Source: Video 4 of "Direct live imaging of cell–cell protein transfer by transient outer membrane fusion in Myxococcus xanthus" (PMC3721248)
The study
M. xanthus is a rod-shaped, gram-negative soil bacterium that glides on surfaces. Its cells can share outer membrane proteins and lipids with one another by a mechanism that was unknown. The authors use live fluorescence microscopy of single cells, and electron microscopy, to study how this sharing works.

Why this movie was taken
It follows the outer membrane of live cells over time. The cells express OM-sfGFP, a bright, fast-folding GFP fused to a type II signal sequence that sends it to the outer membrane, made from the strong pilA promoter. Green therefore reports outer membrane material. Left panel: phase contrast, cells dark. Right panel: green fluorescence of the same field. Cells in this type of assay are imaged on agar pads. Pictures were taken every 30 s; the file has 16 frames, with no clock or scale bar visible in the frames supplied. The exact strain filmed is not given in the caption.

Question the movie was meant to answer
How is outer membrane material distributed on and around neighbouring cells as they move, and does this change over time?

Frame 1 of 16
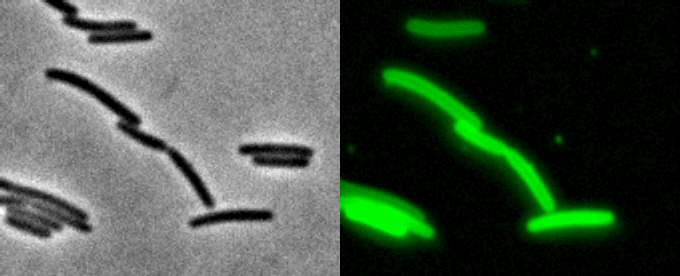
Myxococcus xanthus cells glide over agar as flexible rods, each enclosed by an inner membrane, a thin wall and an outer membrane. The OM-sfGFP reporter carries a lipoprotein-type signal, so the cell should export it, attach lipid to it and anchor it in the outer membrane, probably facing the periplasm. There it can diffuse along the envelope. In other work, cells that touch exchange outer membrane lipoproteins and lipids, which requires TraA and TraB in both partners (PMC3325183). How the material crosses is open: membranes could fuse briefly, or tubes or shed vesicles could carry it. The movie tests where the reporter goes as neighbours meet and part.

At the start, four strongly labelled cells form a chain, touching at or near their poles. The second and third are short, almost equally bright, and joined end to end through a narrowed junction across which the reporter is unbroken. They could be sisters finishing division or two cells stuck by their poles. A packed group beside them is too bright to resolve individual membranes. Labelling varies: one cell in the upper group is dim, while its close neighbour and a separate pair show no detectable reporter. Strains may be mixed, expression may differ, or the dim cell may have received its label from others earlier. Proximity alone has not visibly equalised the label. A few faint specks lie away from any cell and may be shed membrane. No tubes or transfer are evident yet.

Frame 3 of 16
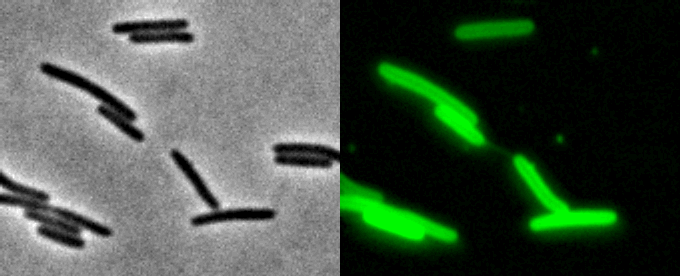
The second and third cells of the chain pull apart, and a thin thread of OM-sfGFP now spans the gap between their poles. At first they move the same way, keeping their poles joined while the third cell backs off the fourth. Within the next 30 s the second cell keeps sliding along the first, but the third moves the opposite way and touches the fourth again. That is either a reversal or, less likely, recoil after being towed.

The gap is almost half the third cell's length, and the thread shows no counterpart in phase contrast, so it is probably outer membrane without a cell body. Two origins fit about equally well. The cells may be sisters whose outer membrane had not fully sealed after division, which suits their short length, equal brightness and pinched junction. Or the outer membranes of two separate cells had adhered or fused at the poles and were drawn into a tube. Continuity is unproven: the thread could also be membrane left on the slime.

The dim cell's close neighbour remains unlabelled, so contact alone still produces no visible transfer.

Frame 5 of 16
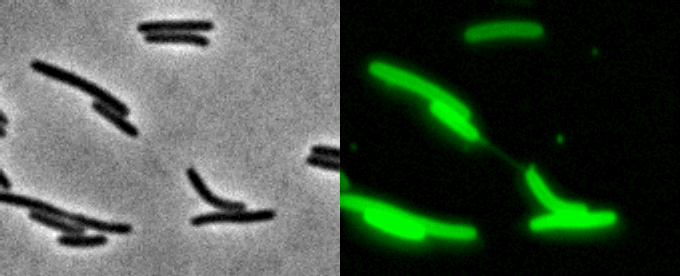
The third cell keeps gliding away from the second, and the OM-sfGFP thread between them lengthens without breaking. The gap nearly doubles in 60 s, mostly in the second 30 s. The third cell does most of the pulling, while the first and second cells draw off together the other way. This sustained travel favours a reversal over the recoil I considered earlier. The third cell's leading half bends to lie along the nearly stationary fourth, probably steered by contact and adhesion.

The thread stays nearly straight and carries about as much reporter per unit length as before, so new membrane is probably being fed in, as when lipid flows from a cell surface into a tether under tension. It still has no cell body in phase contrast. Material laid on slime by a retreating pole would also lengthen, so an open tube joining the two cells remains unproven.

In the packed group, a weakly labelled rod slides out rearward as the long labelled cell beside it glides forward, and no thread shows between them, although glow could hide one. In the upper pair, still only one rod carries detectable reporter, so side-by-side contact shows no visible transfer.

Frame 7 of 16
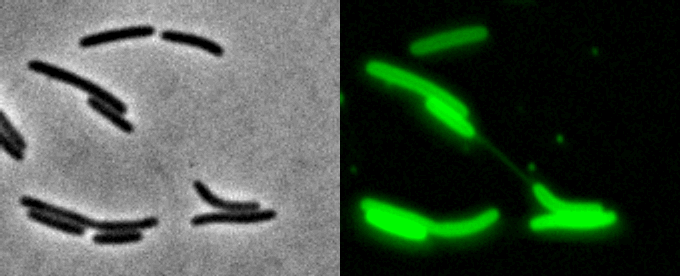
The third cell keeps gliding along the fourth and draws the OM-sfGFP thread out by roughly another third, while the second cell slips back slightly. The thread stays attached at both poles and realigns slightly with the shifting third-cell pole. That weakens my earlier alternative of membrane laid on slime, which should stay in place, and favours a taut tether, probably fed by outer membrane flowing from one or both cells. An open passage between them remains unproven.

As the third cell withdraws, a labelled speck appears where its trailing pole had been and stays put, slightly off the thread. The pole probably shed a vesicle or membrane fragment there, although the pole may merely have uncovered one already present.

The upper pair slides apart in opposite directions, leaving no detectable thread and no reporter on the unlabelled cell. Contact therefore need not produce visible tethering or transfer, although that donor's weak label could hide a thin tether or a small exchange.

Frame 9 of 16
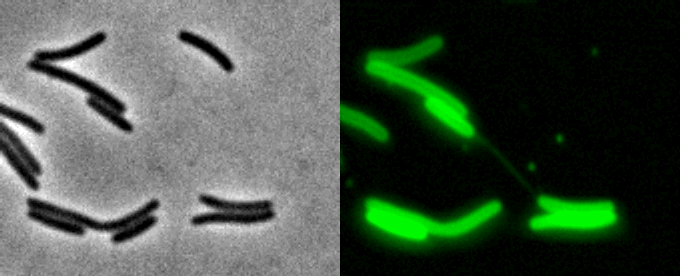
The third cell finishes aligning with the fourth and then almost stops, so the OM-sfGFP tether lengthens by about an eighth in the first 30 s and barely in the second. As that cell's trailing pole swings inward, the tether's end follows it and moves away from the stationary speck. This again favours attachment to the pole over a deposit on slime. The tether is slightly fainter per unit length than 60 s ago, about as expected if the last stretch drew in little new membrane, although a small focus change could do the same. It is no fainter than at 120 s, when it was far shorter, so over the whole pull membrane must have been added. It survives the pause without retracting, but that does not show flow between the cells.

The dim cell leaves its unlabelled former neighbour behind and bends alongside the first cell's free pole, probably through contact and adhesion. It shows no clear gain in reporter. In the lower group, an unlabelled rod that was already travelling under the labelled cells slides on to lie along the long cell's bent free end. It has not visibly acquired reporter, though nearby glow could hide a small transfer.

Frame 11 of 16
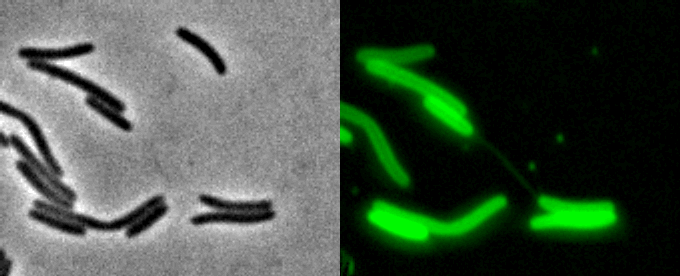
The two tethered cells have stopped moving apart, and their outer membrane thread persists for the full 60 s at almost constant length, still joined to both poles. It does not recoil, sag visibly or break up into beads, so it is a stable structure, probably held by its end attachments and perhaps by the agar. Its slight further fading matches that of the stationary shed specks, so bleaching or focus is enough to explain it and no loss of membrane from the tether need be assumed.

Two unlabelled rods glide in side by side. The leading pole of one meets the long labelled cell, then turns to slide along it. A moderately labelled rod bends in alongside them. Neither unlabelled cell gains visible reporter, but contact is brief and neighbouring glow could mask a small transfer. The dim cell slides past the first cell's pole without brightening.

The isolated unlabelled cell advances, then backs up within 30 s, probably a reversal in which the gliding machinery switches polarity, though a brief slip or recoil would look the same.

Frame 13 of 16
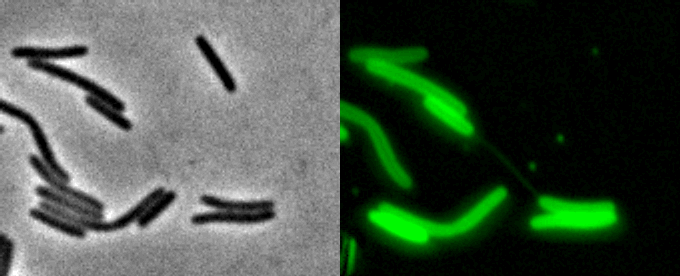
The outer membrane tether has become a long-lived link. Its two cells hardly move, and it keeps its length and both pole attachments for another 60 s without beading or retracting. Since the cells are no longer pulling it out, its end attachments, and possibly adhesion to the agar, probably hold it. Whether OM-sfGFP flows through it still cannot be read, because both cells are bright.

The two unlabelled rods glide on side by side, the inner one flush against the long labelled cell. The outer one bends, its rear half still lying along the moderately labelled rod. Contact is therefore no longer brief, yet neither visibly gains reporter. The unlabelled rod already lying along the long cell's free end slides slightly beyond its pole, and that pole swings with it, suggesting mechanical coupling by adhesion. Its exposed tip shows no reporter after minutes beside that cell, which argues against rapid bulk transfer, though small exchange or a recipient lacking the transfer machinery remains possible.

The isolated unlabelled cell moves forward again. Its backward step was so short that a slip may explain it better than two polarity switches, since models of these cells reproduce a reversal only about every 12 min (PMC10803039). At the field's edge, weakly labelled envelope shows bright sides and dark cores, as expected for an outer membrane reporter.

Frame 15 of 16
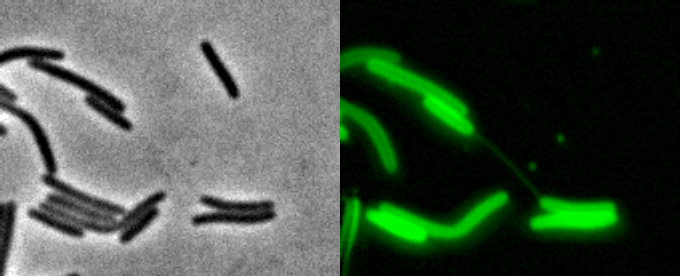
The outer membrane tether still joins the two nearly motionless cells, without beading, retracting or changing length. It brightens at the end of the interval, returning to roughly the reporter per unit length it had when it was a third as long, while nearby shed specks do not brighten with it. Irreversible bleaching or thinning is therefore not the main cause of its earlier dimness. A small change in its height on the agar could explain the rise, so it is not evidence of flow.

Nearby, other cells change partners without tethering visibly. The moderately labelled rod backs away, probably after a reversal, while the outer unlabelled rod glides on, reducing their side-by-side overlap to near contact at the poles. No reporter appears on the unlabelled rod's newly exposed rear. The unlabelled rod beside the long cell's free pole also slides back, and its exposed end remains unlabelled. The long cell's pole swings back only about half as far as it had swung out, so the mechanical coupling I suggested is partial or intermittent. After minutes of contact, adhesion alone has not produced visible transfer, although small exchange or incompatible recipients remain possible.

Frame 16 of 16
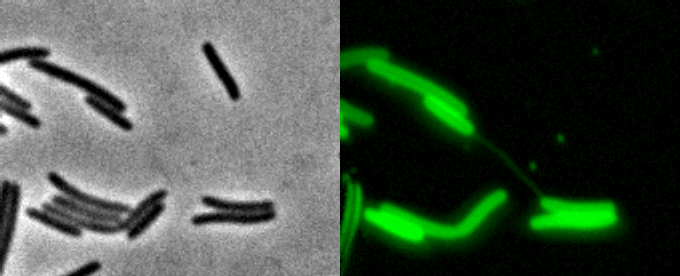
The outer membrane tether still joins the two parked cells at the end of the movie, at least 6.5 min after it formed, with no clear change in length. It now bows slightly, by a few per cent of its length, so it is probably not under strong tension and may rest on the agar. It stays as bright as 30 s ago, so its recovery was not a single-frame flicker. Per unit length it carries about as much reporter as when it first appeared at a third of this length, so membrane was added rather than simply stretched. Whether it is hollow, or carries OM-sfGFP from cell to cell, remains unanswered because both cells are bright.

Other contacts end cleanly within these 30 s. The moderately labelled rod backs well away from the outer unlabelled rod, leaving no detectable thread and no reporter on that rod's exposed pole. The dim cell withdraws partway along the first cell, also without a visible tether. The unlabelled rod beside the long cell slides forward again and stays unlabelled; so quick a back-and-forth may be slipping rather than reversal. Two weakly labelled cells glide in together at the field's edge, and a labelled speck moves ahead of their poles, so shed membrane can be pushed by passing cells.

Tethering is therefore selective or rare here: it may need membrane fusion, compatible TraA, or recent division, none of which this movie tests. Small exchange could still escape detection.

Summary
*M. xanthus* cells glide as flexible rods whose outer membranes touch whenever neighbours meet. OM-sfGFP is made in each expressing cell and anchored in that membrane. At 0 s, four labelled cells form a chain, in which the short, equally bright second and third are joined through a narrowed junction. By 60 s those two part, and a thin labelled thread spans the gap between their poles. The third cell, which probably reversed, glides away and aligns with the fourth, while the first and second draw off the other way; together they pull the thread out about threefold by 240 s. The thread follows the moving pole and has no counterpart in phase contrast, so it is probably an outer membrane tether. Its reporter per unit length stays roughly constant, within about 20%, so its total label more than doubles and membrane must have been fed in, most likely from the cell surfaces. It then keeps its length and both attachments until 450 s while its cells stay parked. Meanwhile other cells meet, align, back up and separate without visible threads. Unlabelled rods lie beside labelled cells, some for minutes, without detectable gain of reporter. Adhesion and exchange therefore appear separable, although recipient competence is unknown.

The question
The movie answers it partly. It shows clearly that outer membrane material is not confined to cell bodies: it also lies in a thread joining two separating poles, and perhaps in small shed specks, some of which passing cells move. The distribution changes with movement: no thread at frame 1, a thread at frame 3, lengthening through frames 5 to 9, and persistence through frames 13 to 16. The movie does not show reporter passing between cells. Both tethered cells start equally bright, and unlabelled neighbours stay dark (frames 1, 5, 13 and 16). In other work, competent recipients gain such a reporter shortly after contact, and not from partners lacking TraAB (PMC6626042), so the dark neighbours may be incompetent or their gain too small to see beside bright cells. Fusion before separation and incomplete division of sister cells are both plausible origins of the tether; adhesion is a third.

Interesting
1. The tether neither beads nor retracts for about 3.5 min after pulling stops, and it ends slightly bowed rather than taut. Slime, agar adhesion or internal material might stabilise it. Its persistence is clear; the cause is a guess. Laser cutting would reveal tension, and bleaching it would test reporter mobility.

2. Only one of several separating contacts leaves a visible thread, and its partners look like possible sisters. Tethering may require recent division, compatible TraA or prolonged contact. Confidence is low from one event, and weak labels could hide threads. Tracking lineages and mixing *traA* mutants with wild type would separate these causes.

3. The four chain cells all sit almost still after about 240 s, while unlabelled and dim cells often keep travelling or switch direction. The tether, mutual adhesion, high reporter expression or strain differences could restrain them. The contrast is visible, but numbers are small: three chain cells and a long labelled cell nearby glide well at first. Speed and reversal rates could be compared across expression levels in isolated cells of one strain.

